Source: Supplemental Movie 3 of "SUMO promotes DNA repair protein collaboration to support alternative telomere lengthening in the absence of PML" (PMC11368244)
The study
The authors work with human U2OS osteosarcoma cells, which maintain telomeres by the telomerase-independent ALT pathway, and with a PML knockout line that lacks PML nuclear bodies. They use inhibitors, induced telomere breaks and chemically induced protein dimerization to test what SUMO does at telomeres without PML.

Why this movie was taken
It is the SUMO1 version of a telomere-targeting experiment in living PML knockout U2OS cells. SUMO1 is fused to mCherry and eDHFR; the telomere protein TRF1 is fused to GFP and 3xHalo and marks telomeres. The small molecule TFH, designed to link eDHFR to Halo, was added after the first time point. Left: composite, SUMO1 magenta and TRF1 green; middle: SUMO1 alone; right: TRF1 alone. A white box marks a region picked out by the authors. Z-stacks were taken about every 5 min; the printed clock runs from 0 to 155.602 min over 29 frames. Scale bars 5 µm.

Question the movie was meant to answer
After the dimerizer is added, do the distribution of SUMO1 and the number, size, brightness or behaviour of the TRF1 foci change, and if so, how and when?

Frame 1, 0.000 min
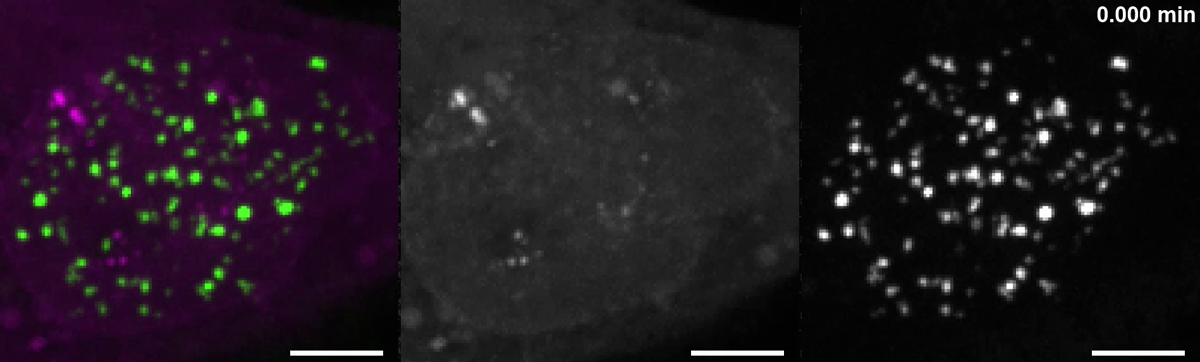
This U2OS nucleus keeps its telomeres long by recombination (ALT) rather than telomerase, and at the start its SUMO1 and its telomeres are essentially separate. TRF1, a shelterin protein that binds duplex TTAGGG repeats, marks roughly a hundred discrete foci scattered through the nucleus. Their uneven brightness fits the very heterogeneous telomere lengths known in ALT cells, though some bright foci may already be several telomeres together.

SUMO1-mCherry-eDHFR is mostly diffuse, with a faint rim that probably reflects SUMO1-modified RanGAP1 at nuclear pores. Its few puncta, including a bright pair near the nuclear edge, lie beside TRF1 foci rather than on them. They cannot be PML bodies, since this line lacks PML; their identity is unknown.

In other ALT cells, PML bodies gather SUMOylated proteins, repair factors and telomeres into APBs, where SUMO binding to SUMO-interacting motifs (SIMs) helps hold the assembly together. TFH should bypass that scaffold by tethering eDHFR-SUMO1 to Halo-TRF1. The test is whether SUMO1 concentrated on telomeres can, without PML, recruit SIM-containing partners and make telomeres cluster into fewer, larger, brighter foci, or whether it merely coats them. This frame is the baseline before dimerizer: telomeres dispersed and not enriched for SUMO1.

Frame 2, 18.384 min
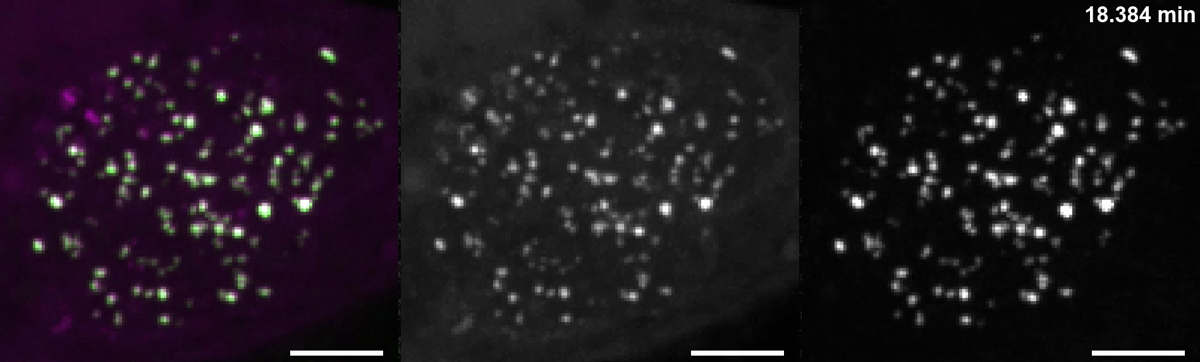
TFH has done its first job: within about 18 minutes SUMO1 has moved onto the telomeres. The SUMO1 pattern now repeats the TRF1 pattern almost focus for focus, and telomeres with more TRF1 generally carry more SUMO1. That is expected if each Halo-TRF1 offers a docking site for eDHFR-SUMO1, so this enrichment reports the tether itself and does not yet show that SIM-containing partners have arrived. The nucleoplasm between telomeres looks darker than at baseline, suggesting that the mobile SUMO1 pool was captured there. The pair of SUMO1 bodies near the nuclear edge remains, though dimmer, and still lacks TRF1; it may have lost SUMO1 to the telomeres.

The telomeres have not clearly clustered. TRF1 foci remain numerous and dispersed, and the brightest ones are similar in size. Neighbours have shifted into some short chains and close groups, but ordinary chromatin motion could explain this. SUMO1 loading therefore precedes any obvious coalescence.

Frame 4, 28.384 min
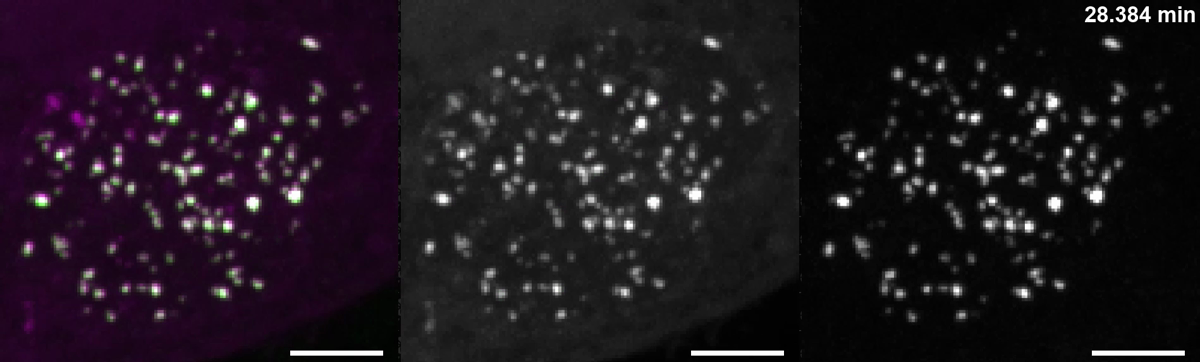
Telomeres are still loading SUMO1 but have not begun to coalesce clearly. SUMO1 at the foci gains on TRF1 over these ten minutes, and the foci also look brighter in the SUMO1 signal itself. TFH capture was therefore probably incomplete at 18 minutes, with the remaining nucleoplasmic SUMO1 still docking, although some TRF1 bleaching could add to the shift in ratio.

The telomeres largely keep their neighbours while the whole array drifts together, as expected for chromatin-anchored ends in a moving nucleus or cell. Local motion is small: a central chain has rearranged into a branched group whose members remain distinguishable, and the brightest focus near one side keeps its small satellite without absorbing it. Such contacts may be early adhesion between SUMO1-coated telomeres, but constrained chromatin motion explains them equally well. If SUMO1 drives clustering here, it lags loading, perhaps limited by partner recruitment or by how slowly telomeres meet. The TRF1-free SUMO1 bodies near the nuclear edge persist.

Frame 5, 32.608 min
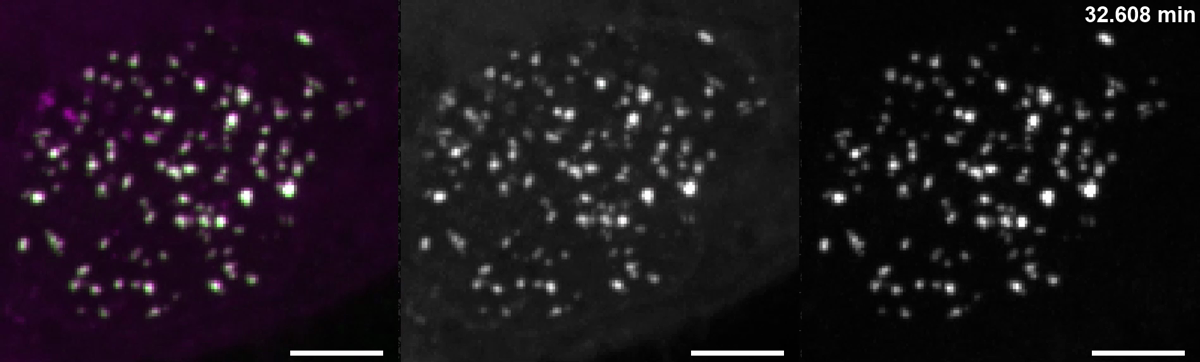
A few neighbouring telomeres have drawn closer over these four minutes, but the array as a whole has not clustered. In the central branched group, the arm that projected from one telomere has folded against it, leaving a more compact, elongated body beside a still distinct partner. A bright pair nearby has narrowed its spacing from about 0.75 to 0.6 µm, and a faint companion next to another focus can no longer be resolved. Most telomeres keep the same neighbours as the array drifts together, and the brightest focus still has its satellite.

These small approaches are what early adhesion between SUMO1-coated telomeres would look like, perhaps through SIM-containing partners bridging them. Constrained chromatin motion, or foci overlapping in depth, could produce the same change, so persistence is the test: fused telomeres should stay together. SUMO1 still matches TRF1 focus for focus and gains only slightly on it, while the nucleoplasm between telomeres dims a little more. Loading has slowed but is not shown to be complete. The TRF1-free SUMO1 bodies remain.

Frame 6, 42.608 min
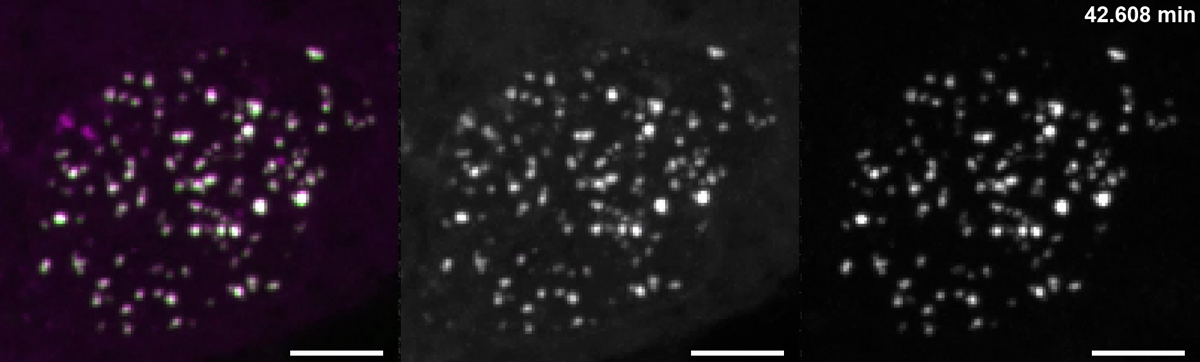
Ten minutes on, a few telomere contacts have held and tightened, but the nucleus still has a dispersed array rather than a few large clusters. The bright pair that was closing is now one short bar with its two parts barely resolved, and the two brightest members of the central group now touch while keeping separate peaks. Persistence makes chance overlap less likely for these pairs, and SUMO1-SIM bridging could be holding them, but neither has rounded into a single focus as a full merger would.

Contacts elsewhere do not all progress. One bright telomere now stands farther from its small satellite, while the brightest focus still keeps its own unabsorbed. In the row below the centre, one gap narrowed as another widened. This mixed direction suggests constrained chromatin motion still dominates, with adhesion at most local and slow.

SUMO1 stays matched to TRF1 and edges up relative to it, so loading is slow now but may not be finished. The TRF1-free SUMO1 bodies near the nuclear edge persist, and another has become visible among telomeres in the nuclear interior, where none was distinct before. It may be a new SUMO1 assembly, or an existing one that moved out from behind a telomere; nothing here identifies it.

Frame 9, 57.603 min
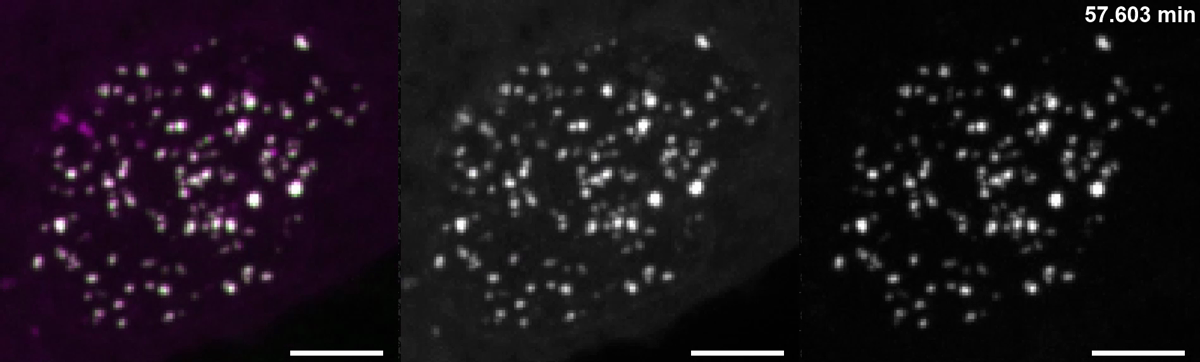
The telomeres are making and remaking contacts without fusing, so the SUMO1-coated array is still dispersed an hour into the experiment. The clearest gain is in the central group: a neighbour that sat apart below it moves in by about 52 minutes and stays, so several telomeres now form one branched, touching assembly with separate peaks. Such growth by addition would fit multivalent SUMO1-SIM adhesion between telomeres that remain tied to their own chromosomes.

The bright bar argues for caution. Its two telomeres pull into a short, almost single body at 52 minutes, then show two peaks again at 57. The pair has stayed together for 15 minutes, but that brief compaction was not fusion; rotation or depth overlap could explain it. Most other bright telomeres keep their size and neighbours.

SUMO1 still follows TRF1 and has gained roughly a tenth on it over these fifteen minutes, mostly because SUMO1 at the foci has risen. Tethered SUMO1 is therefore still accumulating slowly, perhaps as SUMO1 outside the nucleus is imported or newly made, while any clustering remains local. The TRF1-free SUMO1 bodies persist near the nuclear edge.

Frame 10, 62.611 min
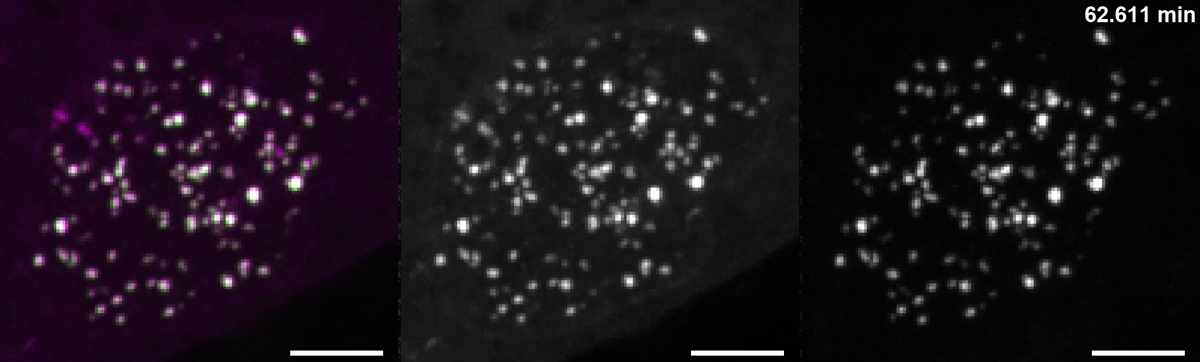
The telomeres are still trading contacts rather than fusing, and one apparent gain has reversed. The lower neighbour that had joined the central group now stands clear of it, so my reading of growth by stable addition was too strong; the two brightest members stay pressed together. The bright bar again shows two distinct telomeres. These pairs behave as if tethered side by side, which weak, reversible SUMO1-SIM adhesion could produce, but so could constrained chromatin motion.

Elsewhere, contacts form. At the left of the central region, several telomeres draw into a loose chain, and a faint elongated pair beside the central group has compacted towards one spot. Depth overlap could explain either, so persistence is again the test.

SUMO1 remains on essentially every TRF1 focus, so separating telomeres have not lost their coat: SUMO1 loading alone does not lock them together at this stage. A TRF1-free SUMO1 body persists among rearranging telomeres in the nuclear interior, without acquiring detectable TRF1.

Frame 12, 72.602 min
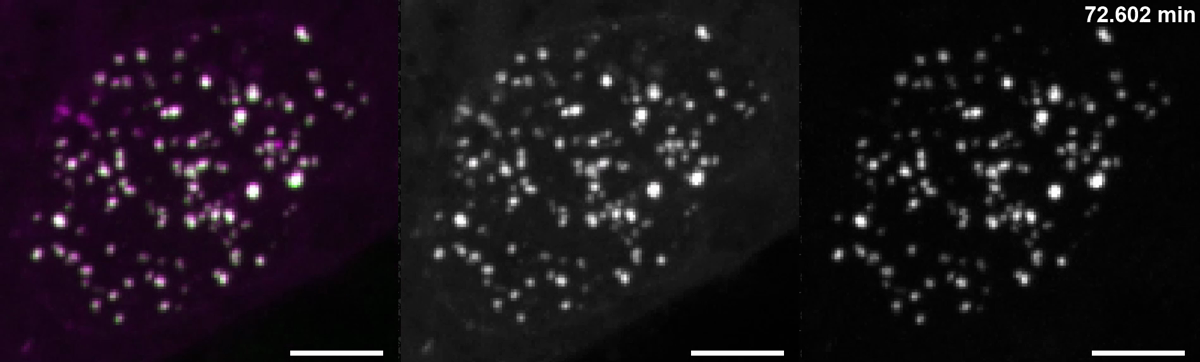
The telomeres keep touching and letting go, and two of the contacts flagged last time have failed the persistence test. The loose chain left of centre has opened, one bright member now standing clear of the upright pair it had approached, and the faint pair that seemed to compact beside the central group is elongated again. Conversely, the lower neighbour that had left the central group moves back over these ten minutes until it nearly touches, while the group's two brightest members remain joined but more stretched out.

The bright bar closes into almost one body at about 67 minutes, then shows two peaks again. Its repeated tightening and relaxing, without separation, suggests two telomeres held side by side, perhaps by weak SUMO1-SIM bridges or simply by neighbouring chromatin; rotation in depth could also contribute.

SUMO1 stays on the TRF1 foci throughout, and the TRF1-free bodies persist. More than an hour after loading began, telomeres remain numerous and dispersed, with no clear nucleus-wide coalescence.

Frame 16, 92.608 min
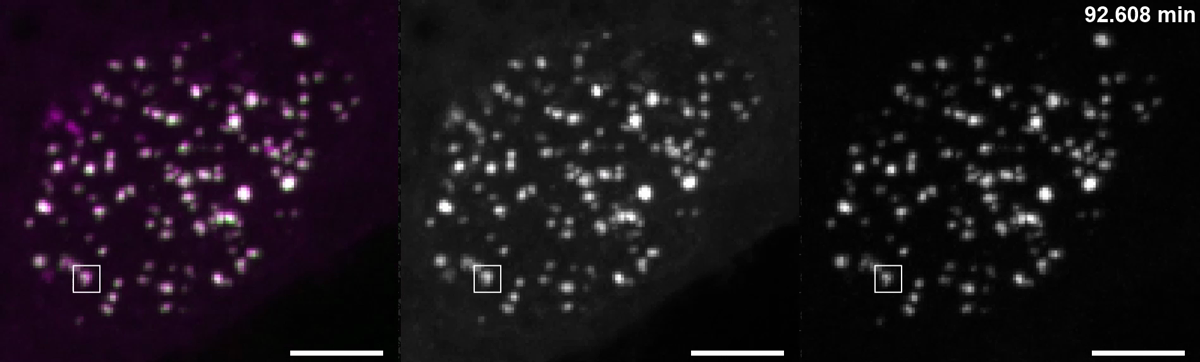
Two telomeres low in the nucleus now make the first contact that looks like a merger, on a local scale. A brighter telomere and a faint partner just below it, both carrying SUMO1, stay separate through about 77 minutes, close up by 83, when the authors' box appears, and form one focus by 88 that is still single at 93. SUMO1-SIM bridging could produce this, but the partner is dim and may simply overlap in depth, so the focus must stay single to count as fusion.

Other contacts go the opposite way. The bright bar opens into two distinct telomeres by 88 minutes and stays open, so its long pairing was reversible rather than a step toward fusion. The central group's two brightest members also part slightly, while two bright telomeres below them close into a short bar.

SUMO1 still coats telomeres that join and telomeres that separate. The coat therefore seems compatible with merging but does not enforce it, and the array remains largely dispersed.

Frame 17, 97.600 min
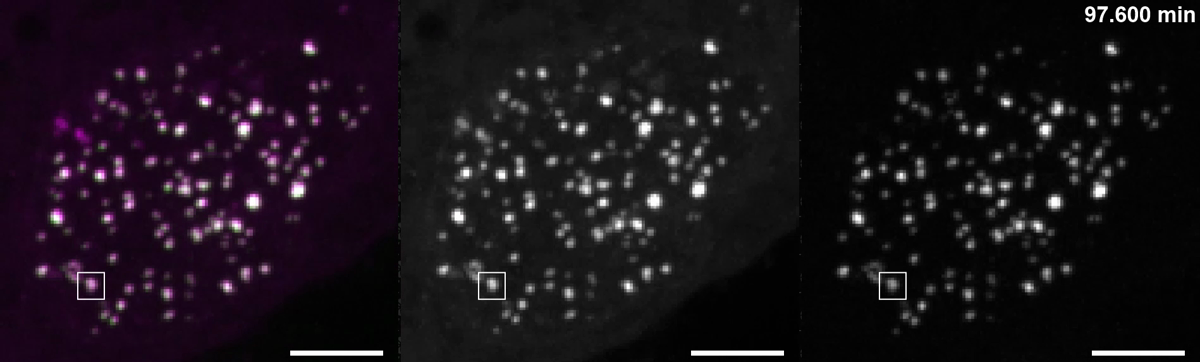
The candidate merger in the authors' box passes another test, while several contacts elsewhere dissolve. The boxed telomere focus is still single, about ten minutes after its two parts became indistinguishable. That favours real joining over a brief overlap, though the partner was dim and depth overlap is not excluded.

The two bright telomeres that had closed into a short bar below the central group now stand clearly apart. A row of three above that group has spread, and a touching pair farther down has opened. Within the central group, one side pair has moved away as the lower neighbour shifts in again. Such partner exchange within five minutes fits tethered chromatin motion with, at most, weak SUMO1-SIM bridging that readily breaks.

The separating telomeres keep their SUMO1, so loss of the coat does not explain their release. TRF1-free SUMO1 bodies persist at the nuclear edge, but the interior one is no longer distinct, perhaps hidden by a neighbouring telomere. The array remains dispersed.

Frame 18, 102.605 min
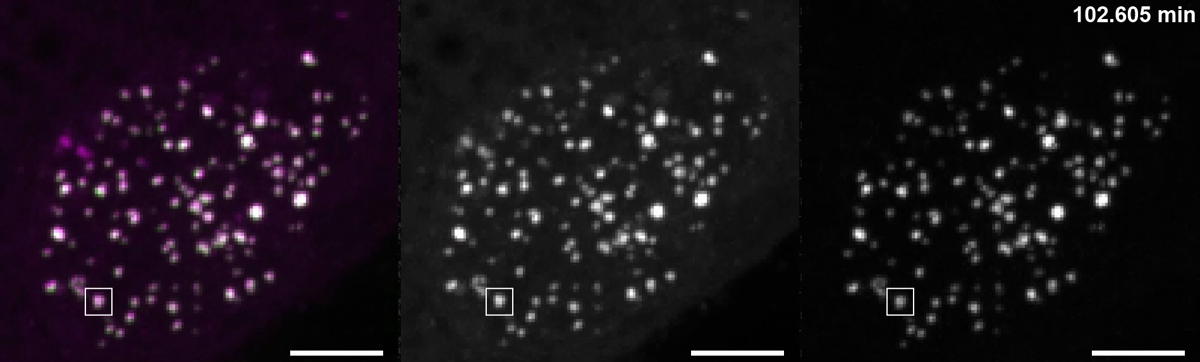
Telomeres in the central group draw together over these five minutes, still without fusing. Two bright members that stood apart now touch, and the lower neighbour presses against them, making a compact assembly with three distinct peaks. Fainter telomeres trail from it in a short oblique row. The elongated upright pair to its left has also shortened into nearly one body. SUMO1-SIM bridging could strengthen such contacts, but both groups have loosened before, and rotation in depth could foreshorten the pair.

Nearer the nuclear edge, one dim telomere leaves one partner and sits closer to another, so partner exchange continues. The boxed focus remains single, about fifteen minutes after its parts became indistinguishable, making a transient overlap less likely.

Beside the box, a dim ring less than a micron across carries both TRF1 and SUMO1, as in the previous frame. It could be several weak telomeres around a gap or a hollow assembly; these images cannot decide. The array remains largely dispersed.

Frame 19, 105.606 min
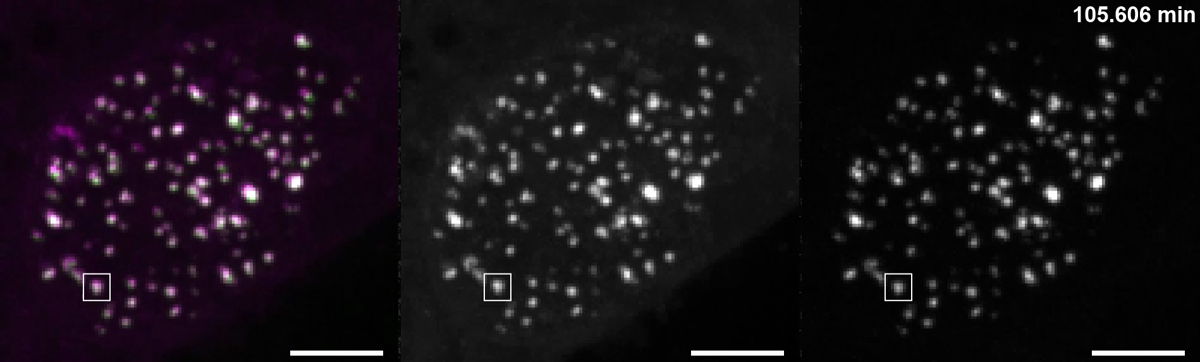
Within three minutes, contacts in the upper nucleus loosen, with no sign of a new merger. A very bright telomere there lets go of the small satellite at its side, which now stands clear, and it stays separate from the large focus above it. A second bright telomere nearby, round until now, stretches into a short oblique streak in both SUMO1 and TRF1. It keeps the same faint neighbours as before, so no telomere has been lost into it. It may have moved while its z-stack was being taken, or its own parts may have separated slightly; one frame cannot decide.

In the central group, the three bright members stay close with separate peaks, but the faint oblique row has come away from them. A small pair beside the group also opens. Close contact therefore persists locally without spreading to neighbouring telomeres, as tethered chromatin motion with at most weak SUMO1-SIM bridging would allow. The boxed focus remains single, modestly strengthening the case for a merger there.

The dim ring beside it now looks like an irregular patch with a tail, so a stable hollow assembly seems less likely. SUMO1 stays on the telomeres that separate, and the TRF1-free SUMO1 bodies at the nuclear edge persist.

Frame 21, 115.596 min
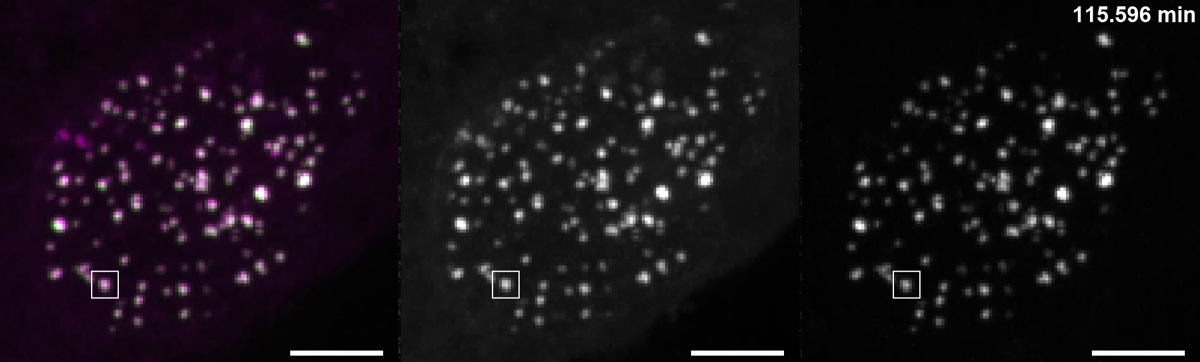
The telomeres are still swapping partners, and the central group has now lost a member. Its lower bright telomere stays against the other two at about 111 minutes but stands clear by 116, while the remaining two pack into a short upright bar. The departing telomere keeps its SUMO1, so any SUMO1-SIM bridging there was again breakable, and the bar could be rotation in depth.

In the upper nucleus, the telomere that had briefly stretched into a streak is one round focus again at 111 and 116 minutes. It carries about as much TRF1 as before it stretched and has the same faint neighbours, so it recovered its shape without gaining a partner; this is not a merger.

Below the central group, a faint telomere now links two brighter ones into a chain that holds across both frames. The boxed focus remains single, nearly half an hour after its parts became indistinguishable, which favours joining there and leaves it the only good candidate so far.

The dim patch beside the box has contracted, arguing against a stable ring. The TRF1-free SUMO1 bodies at the nuclear edge persist, and most telomeres remain separate.

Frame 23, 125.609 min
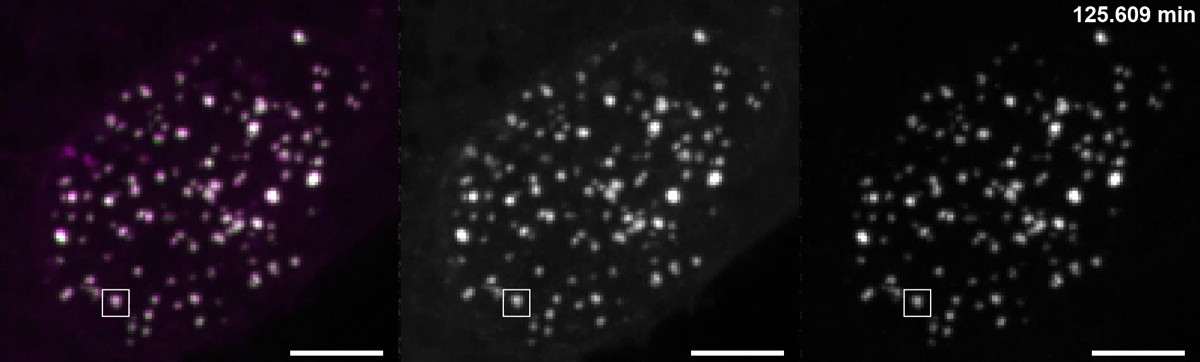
The telomere that left the central group by 116 minutes has joined a different one. With its SUMO1 coat intact, it moves toward the chain below at about 121 minutes and touches it by 126, while that chain's bright members keep separate peaks. SUMO1-coated telomeres can therefore exchange partners within ten minutes, as weak SUMO1-SIM bridging or tethered chromatin motion would allow.

The two telomeres left behind have not fused: their upright bar tilts into an oblique pair, with fainter telomeres trailing from its side. The pair left of this group is also telling. It looks like one round focus at 121 minutes, then reappears as two peaks side by side, turned roughly a quarter turn from its original axis. Reorientation with overlap in depth probably produced that brief single focus, so roundness in one frame is weak evidence of merger.

The boxed focus is different, still single after nearly forty minutes, the stronger case for local joining. The TRF1-free SUMO1 bodies persist, and the array remains largely dispersed.

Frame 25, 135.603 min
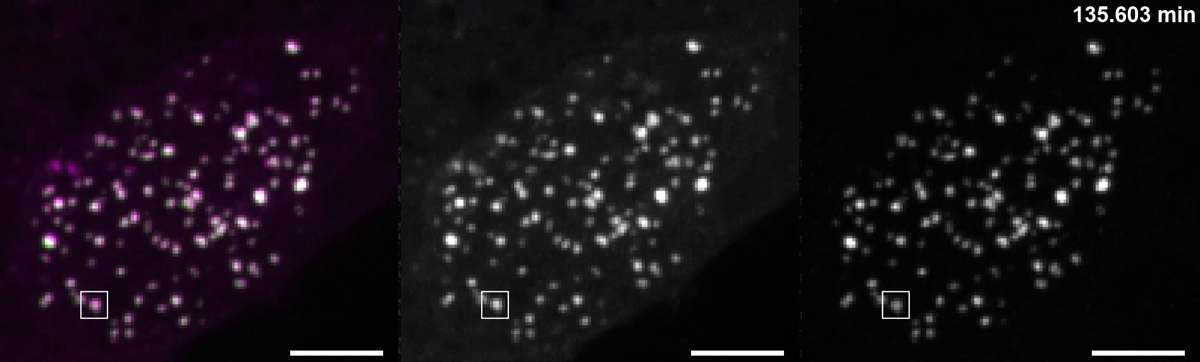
Two of the brighter telomeres in the upper nucleus come together over these ten minutes. They stand apart at first, narrow their gap by about 131 minutes, and touch as an oblique pair by 136. The small telomere that lay between them is no longer resolved, perhaps absorbed into the lower one or hidden by it. SUMO1-SIM bridging could hold such a contact, but the two peaks remain, so this is contact rather than fusion.

Below the central group, the chain keeps its newly joined member with separate peaks, making this contact more than a brief touch. The central oblique pair likewise holds without merging. Nearby, a touching pair opens until it and its neighbour form a spaced row, and a small pair at the nuclear periphery also separates, all still carrying SUMO1.

The boxed focus remains single after nearly fifty minutes, while the dim patch beside it now reaches toward it. TRF1-free SUMO1 bodies persist, and most telomeres remain dispersed.

